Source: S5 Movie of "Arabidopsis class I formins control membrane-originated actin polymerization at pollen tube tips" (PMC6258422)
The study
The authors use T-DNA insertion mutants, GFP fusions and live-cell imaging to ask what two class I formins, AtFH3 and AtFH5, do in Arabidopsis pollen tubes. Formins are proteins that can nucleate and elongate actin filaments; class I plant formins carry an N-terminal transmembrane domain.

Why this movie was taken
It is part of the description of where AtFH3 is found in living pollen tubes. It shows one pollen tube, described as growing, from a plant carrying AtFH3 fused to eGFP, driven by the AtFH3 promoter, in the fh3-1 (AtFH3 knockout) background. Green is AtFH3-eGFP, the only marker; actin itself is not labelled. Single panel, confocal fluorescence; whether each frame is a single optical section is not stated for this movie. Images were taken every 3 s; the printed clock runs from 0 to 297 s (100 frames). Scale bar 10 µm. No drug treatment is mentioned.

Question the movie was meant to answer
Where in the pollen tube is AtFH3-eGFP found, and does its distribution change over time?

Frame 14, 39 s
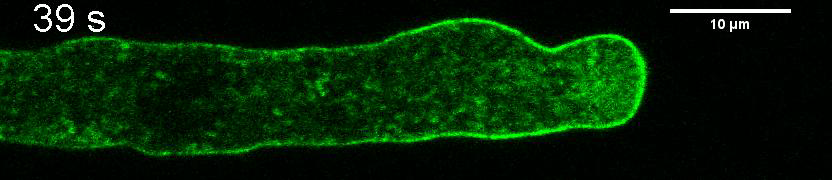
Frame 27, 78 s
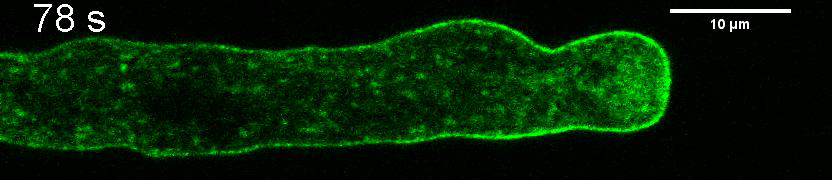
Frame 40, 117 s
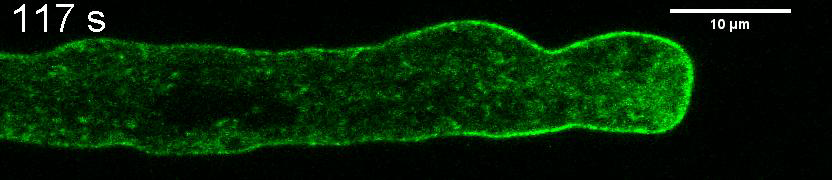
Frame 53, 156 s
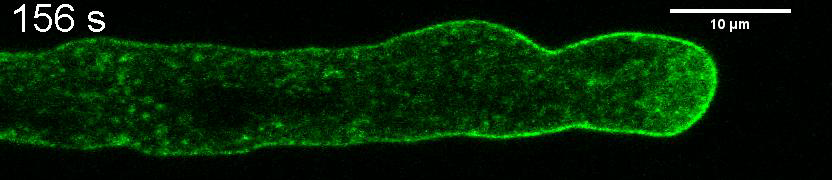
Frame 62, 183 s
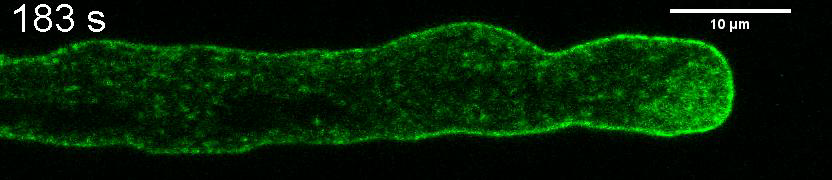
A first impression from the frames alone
Flank membrane made early in the movie stays bright while the bulge membrane fades, so the bright AtFH3 zone may follow the tip. Seen: at 0 s the bulge is among the brightest membrane. By 291-297 s it is clearly dim, but the flanks of the new segment, including parts already present by about 60-80 s and no longer expanding, are still strongly lined. Those flanks were exposed for most of the recording, so bleaching alone should have dimmed them nearly as much as the bulge. Inference: besides bleaching, the membrane signal may decline with age or distance from the apex, or the young flanks may keep receiving protein. This weakens the notes' view that AtFH3 simply stays where it is inserted and that shared bleaching explains the fading. A higher starting level or display saturation is an alternative.

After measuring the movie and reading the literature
Fresh formin-coated membrane near the tip resists fading
In one growing pollen tube, side-wall membrane close behind the tip lost its AtFH3 signal more slowly than the membrane 14-27 µm back, as if young walls were still being restocked, though comparison with the far shank depends on how the signal is measured and restocking itself was not seen.

What cannot be settled comes first. There is one AtFH3 movie, one tube, and no bleach reference or photoconversion, so the cause of uneven fading is untested.

A pollen tube grows at its tip, so each stretch of side wall records when it was made, and because it stays put the same AtFH3-labelled membrane can be followed for 297 s. The first reader saw young flanks stay bright while the older bulge fades.

The pixels partly agree. Between frames 37-46 and 88-100 the bulge kept 0.65 (upper) and 0.71 (lower) of its peak, and the youngest flank 0.96 and 0.85. Equal starts diverged: 189 kept 0.61, 195 kept 0.81. But flank made slightly earlier (x 560-590) did fade, to 0.65 on both walls from frames 24-33. It holds, then declines as the tip leaves. A paired test on the same wall pieces shows slower loss while 5-14 µm from the apex than at 14-24 µm in 10 of 10 blocks by cytoplasm-subtracted signal and 8 of 10 by peak; at any one time, wall inside 14 µm fades more slowly than wall at 14-27 µm in 8 of 8 windows by either.

Other measurements go against a simple story. Against the far shank, young flank is slower in 8 of 8 windows by subtracted signal but only 5 of 8 by peak. A model with one zone edge picks 11 µm by subtracted signal, but 27 µm with faster loss inside by peak, where a fixed rate per place fits better still. The measures err in opposite ways: peak includes cytoplasm that does not dim, and subtraction is distorted as the apical vesicle cloud moves on. Clipping shifts ratios by at most 0.03, and a focus change reverses without bulge recovery.

I infer that young flank still receives unbleached protein for about 9-14 µm of growth, about even odds. Faster removal from wall 14-27 µm back is the main rival, and the two could act together. Whether the bulge fades beyond bleaching is undecided (6 of 8 windows by peak, 4 of 8 subtracted).

The bright zone's rear edge advances with the tip, yet AtFH3 is only partly tip-following; AtFH5 in the sister movie is the clear case. The paper calls AtFH3 'quite evenly' spread and Fig 4B shows this tube without plotting it. Even in the first frames shank is 110-135 and bulge 200-212, though earlier bleaching might contribute. The nearest work found AtFH3 nearly immobile and BFA-insensitive, which fits local delivery without showing it. Photoconverting flank and bulge in one growing tube would decide.

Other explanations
1. Active removal in the 14-27 µm zone added to bleaching (about 20%), or mixed with supply. For: peak loss fastest there, 6 of 8 windows, peak-based zone model puts faster loss within 27 µm. Against: 4 of 8 by the subtracted measure; published AtFH3 unchanged after BFA, AtFH5 depleted from the membrane (PMC9232206).
2. Uniform bleaching with retention, differences from cytoplasm mixed into the signal (about 15%). For: far shank peak contains non-dimming cytoplasm, and peak 5 of 8 is near chance. Against: 10 of 10 paired blocks on the subtracted measure, 8 of 10 on peak; both measures agree for inside v 14-27 µm.
3. eGFP maturation or pH-dependent brightness in young wall (about 10%). Untested.
4. Focus drift, tilt or clipping (about 5%). Against: checks. A fixed rate per place, as tilt might give, fits peak signal well, but the paired test, with each place changing rate as the tip leaves, speaks against it.
5. Lateral diffusion from the apex: unlikely; AtFH3 extracellular-domain mobile fraction 12% in leaf epidermis (PMC9232206).
Earlier bleaching during set-up may explain the step already present at t=0 (shank about 110-135, bulge 200-212).

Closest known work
Nearest: PMC9232206 (opened, passages). AtFH3:mNG non-polar; AtFH3 extracellular-domain mobile fraction 12±3.6% by leaf FRAP; AtFH3:mEosFP photoconverted in subapex or shank, followed 1-2 min for lateral diffusion; BFA leaves AtFH3 unchanged; continuous secretion is raised for AtFH5. Same: protein and anchoring. Left as new: only that in one tube the rate of signal loss from fixed AtFH3 membrane changes with distance from the apex; no passage read reports this. Its figures were not viewed.
PMC5293803 (opened, passages): review of apical and lateral secretion models; AtPRK1::GFP FRAP in tobacco. Same: local delivery near the tip. Differs: other proteins, site disputed.
PMC6258422 (source, opened): says evenly distributed.
PMC7573165, PMC4844360: seen in search only.

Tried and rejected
Shank-referenced slopes: too noisy, subtraction not peak-aligned, frames 61-80 distorted lower-wall ratios up to 1.9; replaced by checks. Purely tip-locked AtFH3: rejected as a full account, though the same test prefers it for AtFH5 (upper rmse 0.151 v 0.219), so the method can find such a zone. A sharp 14 µm boundary: dropped, since model fits give 11 µm, 9-11 µm or 27 µm depending on the measure. Actin and RabA4b movies not opened: other labels.

